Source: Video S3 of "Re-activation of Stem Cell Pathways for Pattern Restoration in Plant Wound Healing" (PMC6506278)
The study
The authors use a UV laser to kill single cells or small groups of cells in the root meristem of living Arabidopsis thaliana seedlings, then follow the surrounding tissue by live imaging.

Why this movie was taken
It is part of the long-term time series used to count cell divisions near ablation sites. A root grows downwards on a vertically mounted confocal microscope whose stage automatically tracks the tip. The single greyscale channel appears to be propidium iodide, which outlines cell walls and enters dead cells; shortly after ablation its signal can be oversaturated and overlap intact neighbours. From outside inwards the layers are lateral root cap, epidermis, cortex, endodermis and pericycle. Images were taken every 12 min; the printed clock runs from 0.0 to 19.8 h. The genotype (probably wild type), the cell types ablated in this root and the scale are not stated.

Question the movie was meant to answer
Do cells near the ablation sites divide, and if so which ones, when, and with the new wall in what orientation relative to the root axis?

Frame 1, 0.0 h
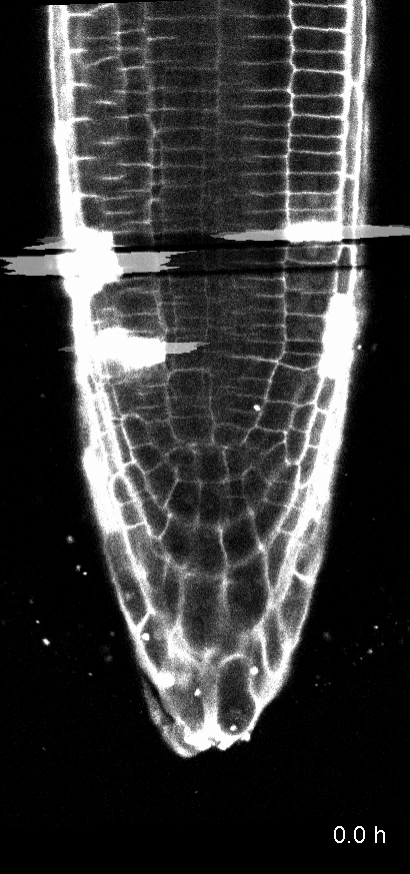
The Arabidopsis root meristem builds the root from continuous cell files, seen here in lengthwise section with propidium iodide outlining the walls. At the tip, large columella cells and thin lateral root cap layers sheathe the stem cell niche, from which epidermis, cortex, endodermis and the inner stele run shootward. The many closely spaced cross walls record the usual mode of growth: cells divide with the new wall perpendicular to the root axis, which lengthens a file without adding a layer.

Plant cells are cemented by shared walls and cannot crawl into a gap, so a lost cell has to be replaced by growth and division of its neighbours. A wall laid parallel to the axis would instead place a daughter inward or outward, and this is the orientation to watch for.

The root is freshly wounded. Dye floods dead cells at two sites on one flank, one in the outer layers and a more rootward one reaching deeper, and at a thin site in an outer file on the opposite flank. Rootward of that thin site, saturated signal also fills a stretch of the inner root cap layer lying against the epidermis, between intact cap cells of the same layer, so young cap cells there are probably dead too. Signal spills over intact neighbours, so the exact dead cells are uncertain. Surrounding files still look orderly, with no wound-associated division recognisable yet.

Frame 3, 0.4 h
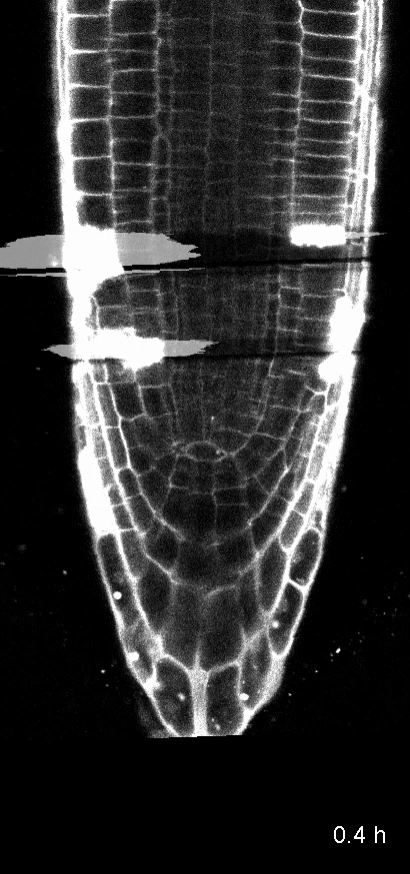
The wounded meristem is still in its first response, before any division that these frames can show. The killed cells stay in place as dye-filled bodies, because walls and middle lamellae hold a corpse within its file. On the less damaged flank, the isolated corpse now appears as a compact, sharp-edged block just inside the thin root cap layers. The section cuts the outer files obliquely here, with no clear cortex–epidermis boundary beside it, so its layer cannot be named yet. On the other flank, the living cell just rootward of the upper wound seems to bulge against the dead mass. Loss of turgor in a killed cell would let pressurised neighbours swell into its space within minutes, but spilling signal and changed focus could mimic this.

The optical section has moved closer to the root's midplane, bringing the curved ground-tissue layers and a small lens-shaped cell at the stele's pole, probably in the quiescent centre region, into view. Newly visible lengthwise walls therefore cannot be counted as new divisions. Twenty-four minutes is also probably too short for a wound-induced one.

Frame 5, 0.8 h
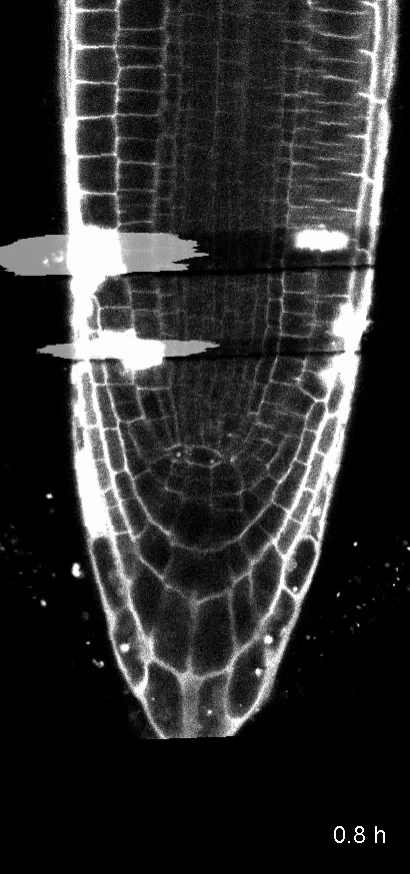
The meristem is still in its pre-division phase: no new wall can be attributed to wounding, and the dead cells remain wedged in their files. The corpse nearest the cap on the less damaged flank keeps its size and shape, so its neighbours have not visibly crushed or replaced it. On the other flank, the living cell rootward of the upper wound keeps its rounded face against the dead mass. That persistence favours real swelling into the lost cell's space over a passing focus effect, although saturated signal still hides the contact. It has not clearly advanced, as expected if turgor-driven bulging came early and slower wall growth must follow.

The distance from the wounds to the quiescent centre region has barely changed, so this part of the meristem elongated little in 24 minutes. Farther shootward on the less damaged flank, epidermal cross walls look denser and the epidermis–cortex boundary fades because the section now cuts these files differently; they are not a burst of divisions.

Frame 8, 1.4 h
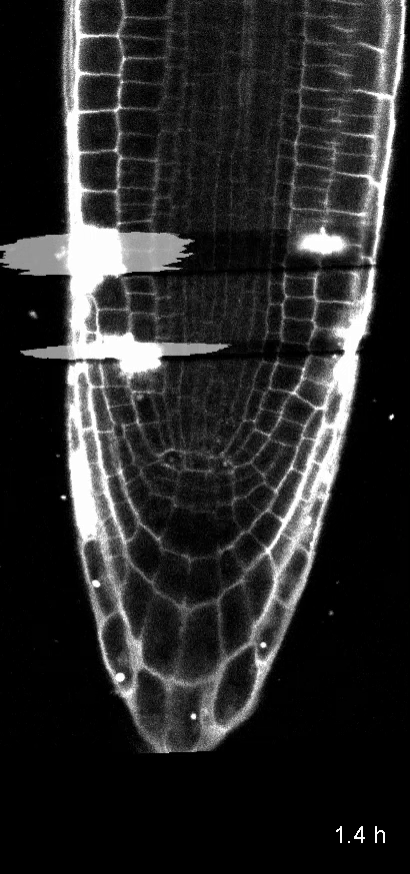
The wounded meristem is still holding its shape rather than replacing cells: no new wall beside a corpse can be pinned to wounding. The clearest change is in the isolated corpse on the less damaged flank, whose saturated core shortens across the root by about an eighth while its ends blur, with a small dye-filled point extending shootward. The section is probably moving off this corpse, so the narrowing need not mean that neighbours are squeezing it; dye may be collecting at a wall junction.

As the cortex–epidermis boundary sharpens there, this corpse appears to straddle it, so cortex, epidermis or both may have been hit. On the opposite flank, the swollen cell rootward of the upper wound stays rounded without clear further advance.

Extra walls in the columella and in files near the wounds resolve with the changed focus, so they are not counted as divisions. Unidentified bright bodies shift position inside intact cap cells, probably carried by streaming cytoplasm, suggesting these cells are alive.

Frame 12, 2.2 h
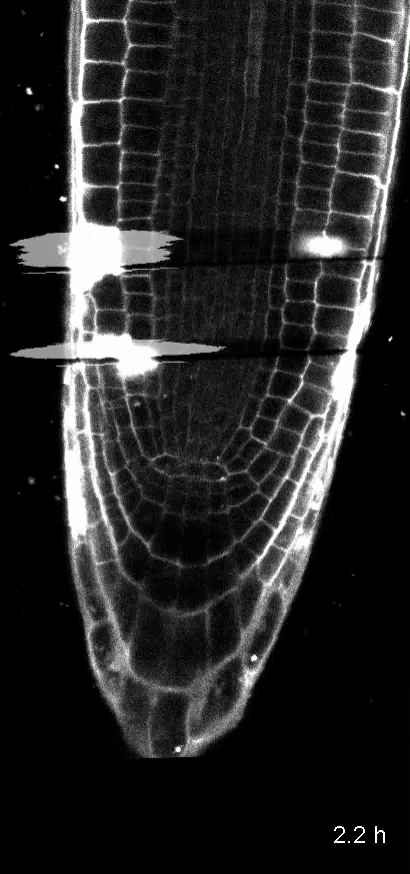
The meristem still shows no wound-associated division, but its living cells keep growing: the quiescent centre region and the deeper wound have moved slightly apart, a few percent over 48 minutes. Slow expansion of the intervening cells, with walls yielding to turgor, would do this, though a drifting section may contribute.

On the less damaged flank, the shootward epidermis–cortex boundary is now sharp and the crowded short cross walls there have gone. Walls do not vanish, so this confirms that they came from an oblique cut rather than divisions. The boundary runs into the corpse's persistent dye-filled point, strengthening the idea that dye sits at a wall junction and that the corpse straddles both layers. It has not clearly narrowed further, so squeezing by neighbours remains unproven.

On the other flank, the rounded cell still abuts the upper wound without measurable advance. Early swelling has apparently stalled; cells may now be preparing to divide, but wall staining cannot report that.

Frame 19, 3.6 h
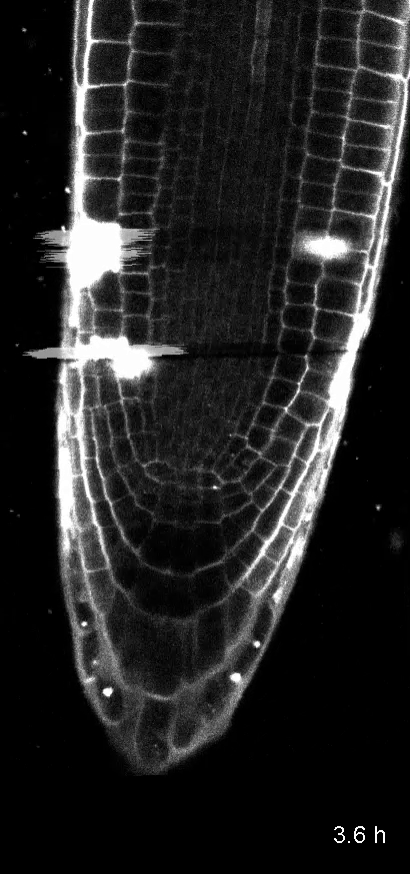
The meristem keeps elongating and dividing around corpses that are not yet being replaced. The quiescent centre region moves roughly 5% farther from the deeper wound, and epidermal cross walls shootward of the upper wound recede by a similar proportion. Meanwhile the columella barely lengthens, so slow growth is occurring in the files on both sides of the damage.

The dye haloes on the more damaged flank shrink steadily while their saturated cores remain. The stained nucleic acids may be degrading or dye may be bleaching or leaking; less saturation cannot be read as neighbours filling the space. The isolated corpse opposite has not narrowed further, which weakens the idea of progressive squeezing.

Shootward of the upper wound, epidermal cells divide in the ordinary plane: a thin cross wall appears in the second cell from the corpse at about 2.8–3.0 h and strengthens, and another begins in the third at about 3.6 h. Neither cell touches the corpse, so these are best read as normal, file-lengthening cycling. No wall parallel to the axis can be identified beside a corpse. The rootward end of the cortical cell just inside the upper corpse is already free of glare and still undivided, so any reoriented division there is yet to come.

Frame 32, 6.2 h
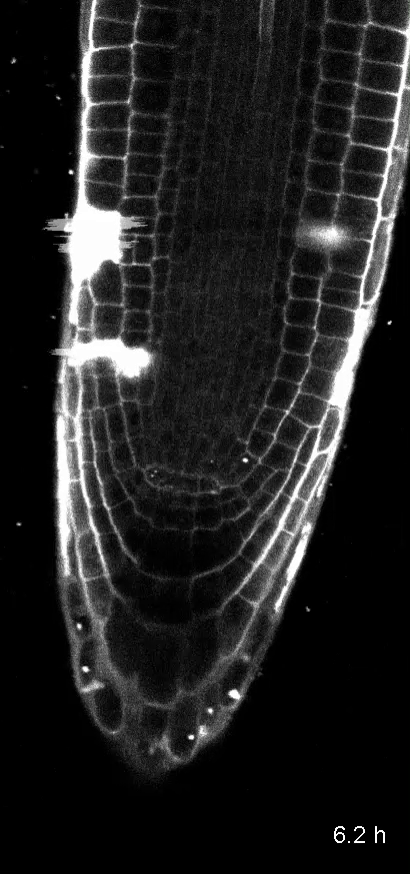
The meristem now starts replacement. A cortical cell just inside the upper corpse lays down a short wall parallel to the root axis: its rootward end, already clear of glare, has no convincing wall at 3.6 h, shows one from about 4.0 h, and the wall strengthens steadily to 6.2 h. This orientation departs from the file's usual cross walls and splits the cell into inner and outer daughters, with the outer one against the corpse and positioned to grow into the lost epidermal space. The steady strengthening fits a young wall maturing, so the division dates to roughly 4 h after imaging began. Nothing yet shows that the outer daughter has expanded or changed fate.

The epidermal cell touching the same corpse on its shootward side divides differently: a thin cross wall appears around 4.2–4.4 h, sharpens and persists. The next two cells up the file made the same kind of wall within the previous 1.5 h, so this looks like ordinary cycling rather than a wound response. Neighbours of one corpse thus divide in different planes, and only the inner contact goes with the reoriented one, which suggests a positional cue. The rounded rootward cell remains undivided, and no reoriented wall is identifiable beside the fading, increasingly blurred corpse opposite.

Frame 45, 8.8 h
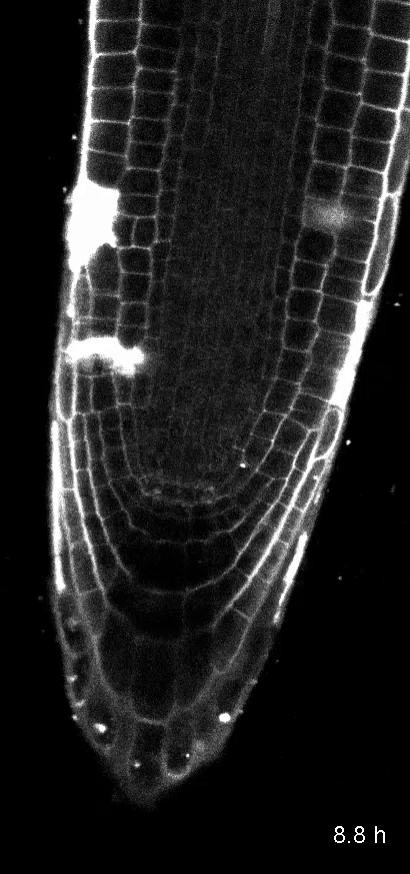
The upper wound is moving from reoriented division into early replacement. The cortical cell's axis-parallel wall persists and becomes clearer, confirming a periclinal division. The outer daughter widens and rounds out against the corpse, and by 8.8 h she slightly indents the dead mass beyond the old cortex–epidermis boundary. Turgor pushing a yielding wall into an unpressurised space would produce this; shrinking glare may exaggerate the advance, but the indentation is local to her. In other ablations of this meristem the inner neighbour also tends to take the lost cell's place (PMC10685261). Whether she adopts epidermal identity cannot be read from wall dye.

A second response probably begins on the opposite flank. In an epidermal cell lying against the dye-filled root cap cells, a faint oblique, nearly lengthwise wall appears at about 7.4–7.8 h and persists to 8.8 h, while the cell's outer corners and cross walls stay put. It would cut off an outer daughter next to the dead cap, again dividing on the inner side of a loss.

The next cortical cell shootward of the upper pair, also beside the corpse, shows an ordinary cross wall, previously masked by glare. The rounded rootward epidermal cell lengthens without a clear new wall. The file between the wounds lengthens by about 15%, and that from the deeper wound to the quiescent centre region by about 10%. The isolated corpse opposite blurs to a haze through which intact cell outlines show, so it probably lies outside the section and its replacement cannot be judged.

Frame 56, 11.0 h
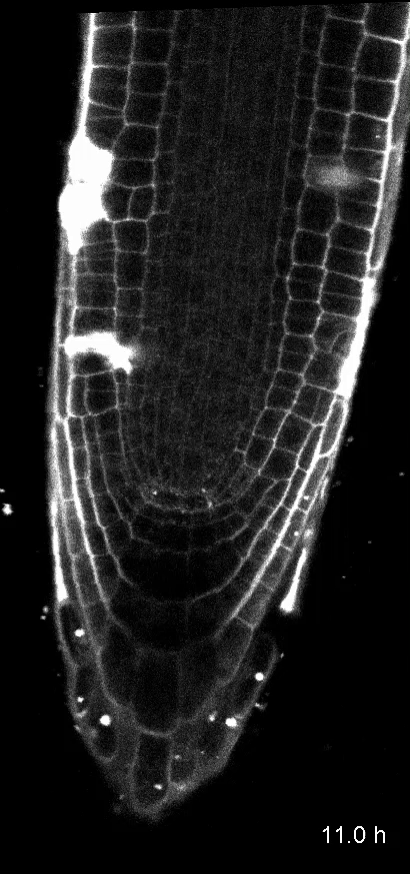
Two wound sites are now being filled by cells from their inner side. At the upper wound, the cortical cell's outer daughter widens by about 40%, pushing farther into the corpse's space while her inner sister keeps nearly the same width. Sustained, one-sided growth supports replacement by turgor-driven wall expansion rather than shrinking glare alone, though her fate remains unknown.

On the opposite flank, the oblique wall in the epidermal cell beside the dead root cap becomes a distinct curved partition by 10.0 h. A second epidermal cell, two places rootward, gains a straight wall parallel to the axis between about 9.8 and 10.2 h. Both persist while the surrounding cell outlines hardly change, so these are reoriented divisions rather than a new cut through old walls; they put outer daughters against the lost cap cells.

Rootward of the upper corpse, cross walls also emerge in the rounded epidermal cell from 9.4 h. Two appear within one cell, one soon as strong as old walls, while a tapered cap-side cell vanishes from the same place. The section has probably slid into a neighbouring epidermal file, so I do not count them.

Below the deeper corpse, an epidermal cell rounds up into the dead space and the next cell rootward gains an ordinary cross wall by 10.6 h. A seam crosses the upper corpse by 11.0 h as living files lengthen: the file between the wounds grows by about a fifth, that to the quiescent centre region by about 8%. Outer root cap cells separate nearby, probably through normal shedding.

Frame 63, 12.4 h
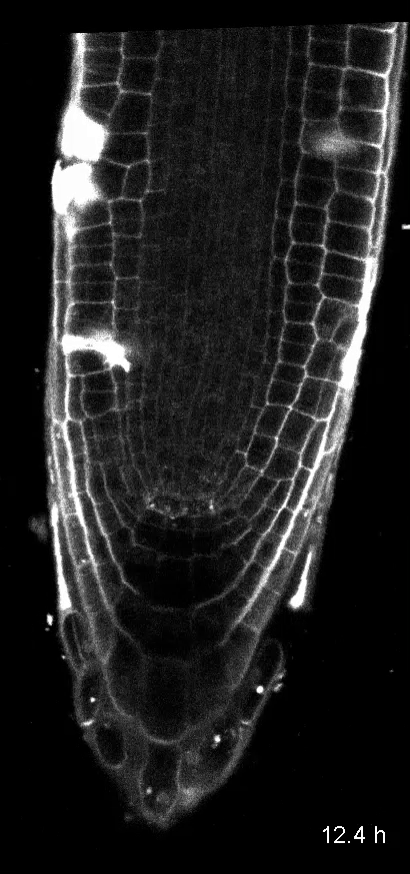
Replacement continues from the inside while the upper wound opens along the root axis. The cortical cell's outer daughter keeps her domed front in the corpse's space and still widens, by about 12%, somewhat more slowly than before; no second division is visible in her or her inner sister. The seam between the two dead cells widens into a dark gap by 12.4 h, because corpses cannot grow and the living files around them still do: the distance between the wounds increases by about 14%, against about 4% from the deeper wound to the quiescent centre region.

On the opposite flank, the epidermal cell between the two already divided ones gains its own wall parallel to the axis, faint at about 11.4 h and clearer by 12.0–12.4 h. Three consecutive epidermal cells beside the dead root cap have now divided periclinally or obliquely at different times, which a single shift of the section would not produce. Their outer daughters lie where the lost cap cells were, although wall dye cannot show cap identity.

Rootward of the upper corpse, strong and faint epidermal cross walls alternate, the usual pattern of a proliferating file, but they came into view with a change of section and cannot be dated.

The deeper corpse's outer part thins to about two-thirds of its 8.8 h thickness. The living epidermal cell rootward of it keeps a convex front against the dead material while its base wall stays fixed, which favours growth into the space over dye loss alone.

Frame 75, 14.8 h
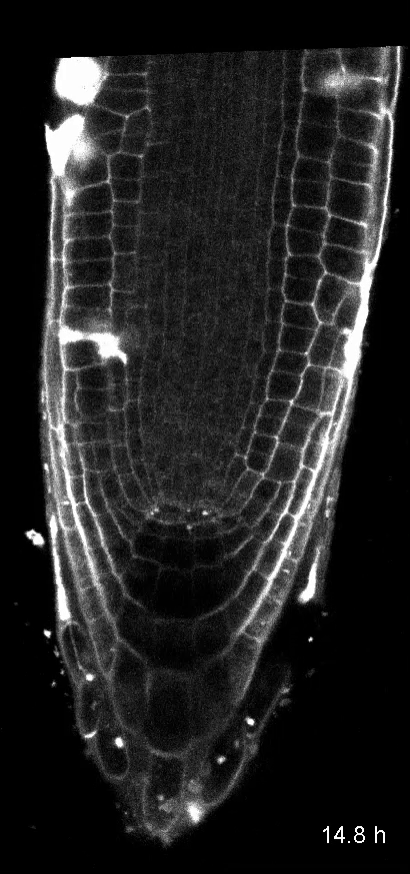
The replacement lineage at the upper wound divides again. At about 14.0–14.2 h a thin, slightly oblique transverse wall appears across the cortical cell's outer daughter and persists, making two shorter cells, the division plane that builds a file. A fainter wall at a similar level may cross her inner sister from about 14.4 h. This fits a restorative program, in which a reoriented division supplies an outer cell and ordinary file-lengthening divisions follow, but wall dye cannot show epidermal fate.

Cortical cells on either side of this pair also gain cross walls by about 13.6 h. Epidermal cells not touching a corpse made such walls earlier, so these may be normal cycling.

On the opposite flank, the three lengthwise walls in the epidermal cells beside the dead root cap persist, and the most shootward outer daughter has enlarged, bulging toward the cap. These new outer cells are being retained and are growing, as replacements would.

The gap between the two dead cells of the upper wound widens as living files lengthen. The rootward corpse's saturated core withdraws outward, leaving haze beside the outer daughter, consistent with her pressing it out, though dye loss could contribute. Faint lengthwise walls rootward of the deeper wound are too ambiguous to count as divisions. The isolated corpse opposite is only an out-of-focus haze.

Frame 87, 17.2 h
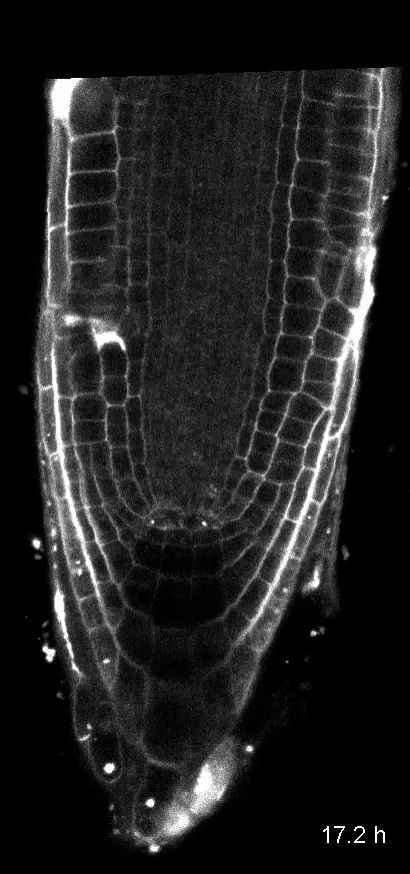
The upper wound is being carried out of the meristem's imaged tip by growth, so its replacement lineage cannot be followed further; the outer daughters leave view by about 16.4 h, their fate unresolved. The epidermal cells just rootward lengthen by about a quarter without new cross walls, most strongly beside the corpse. They may be relaxing into the opened space, or simply following the usual increase in elongation shootward. From the deeper wound to the quiescent centre region, growth is nearer 12–14%.

The deeper corpse's outer part fades, and its remaining dye forms a cap over the rounded end of the cortical cell rootward, probably turgor pressing into dead material. As the section moves, the endodermis on its inner side comes into view. By about 17.0 h the endodermal cell there appears split by a faint wall roughly parallel to the axis, with a small outer cell bulging toward the corpse. This resembles the inner-neighbour response at the upper wound, but the wall was already present when it appeared, so its age is unknown. The lengthwise wall emerging farther shootward may be no more than a layer boundary.

On the opposite flank, the first epidermal outer daughter beside the dead cap remains, while the walls of the other two pass out of view as the section shifts.

In the root cap, dye floods an outer cell from about 15.2 h, starting at a nucleus-like body. Its membrane has failed, probably in normal cap cell death.

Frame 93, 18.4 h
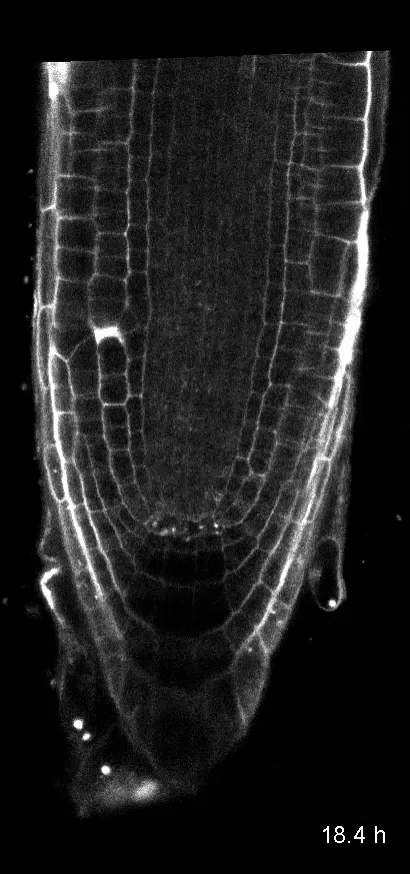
The deeper corpse is being pinched to a remnant within the cortical file, and its inner neighbour has divided. The endodermal cell beside the corpse is now clearly split by an oblique, largely lengthwise wall: a small outer cell sits against the dead cell's inner face and slightly indents the cortical layer, while an inner cell continues the endodermal file. The endodermal cells just shootward and rootward have no such wall. This matches a restorative division from the inner side, although it formed before this section showed it and cannot be dated.

The dye cap becomes a thin, waisted block between rounded living cells, as turgor pushing from both ends would make it. Outward of it, the dead epidermal part disappears by about 18.0 h and an oblique wall now runs from the corpse to the outer epidermis. Neighbours may have closed in there, but the section moved too. Files between this corpse and the quiescent centre lengthen about 5%.

The lengthwise wall shootward of the corpse now continues unbroken through the visible files, and the opposite epidermis blurs simultaneously. That favours an existing epidermis–cortex boundary over periclinal divisions of those cells.

At the tip, the root cap is shedding its outer layer: the dye-flooded cell slides around the apex, a flank sheet buckles, and a cell opposite hangs free. Loosened middle lamellae and continued root growth probably drive this, as in normal cap turnover.

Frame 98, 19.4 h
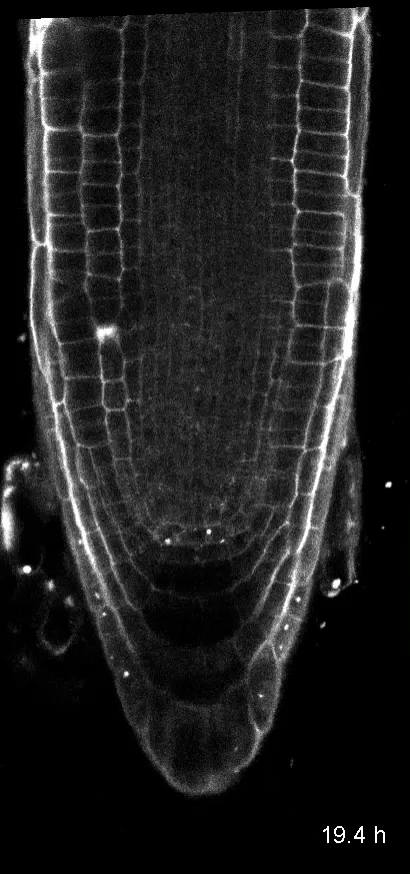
The root cap completes the release of an outer layer while the last visible corpse keeps shrinking. By 18.8 h the dye-filled remains have cleared the apex, and the sheet then swings away from the flank and falls behind the tip, its free end curled. Enzymes that loosen middle lamellae probably free it. Cell outlines in the sheet show it leaving as linked cells, and the exposed cap beneath is smooth and mostly excludes dye, as living cells should. Nothing ties this shedding to the ablation.

At the deeper wound, the corpse narrows and dims between its cortical neighbours, consistent with continued compression, though dye loss or the changing section could contribute. On its inner side, the small outer endodermal cell stays wedged against it through 19.2 h, with its partition from the inner cell still visible, and fades only as the section leaves this layer. On its outer side, the epidermal file now looks continuous, and the formerly oblique wall lies nearly transverse. Neighbours may have closed the gap, but the opposite flank's abrupt sharpening shows that the section moved.

The cortex–epidermis boundary runs unbroken toward the wound, further weakening the periclinal reading for the cells shootward. The corpse and quiescent centre region separate by only about 4%.

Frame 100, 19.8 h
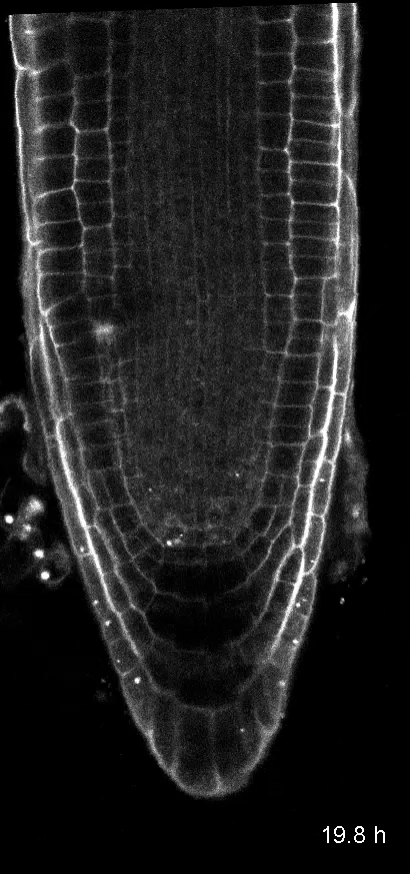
The deeper wound ends the movie only partly repaired: its last dead cell still sits in the cortical file. The corpse blurs and dims within 24 minutes, but the divided endodermal cell on its inner side and the walls of the living cortical cells just rootward fade with it, while columella side walls and crowded epidermal cross walls come into view. The section has therefore moved to another depth; this is not sudden clearance. The stem cell region keeps its curved, orderly layers, so the meristem's organisation has survived the damage.

The detached root cap cells keep falling behind the advancing tip.

Across the movie, the wound responses share one direction: the inner neighbour divides. The cortical cell inside the upper corpse divided parallel to the axis at about 4 h, her outer daughter grew outward and then divided transversely near 14.2 h. Three epidermal cells inside the dead root cap on the opposite flank divided with lengthwise or oblique walls between about 7.5 and 12 h. An endodermal cell inside the deeper corpse was found already split by about 17 h. Whether any progeny took the identity of the lost cells remains unknown.

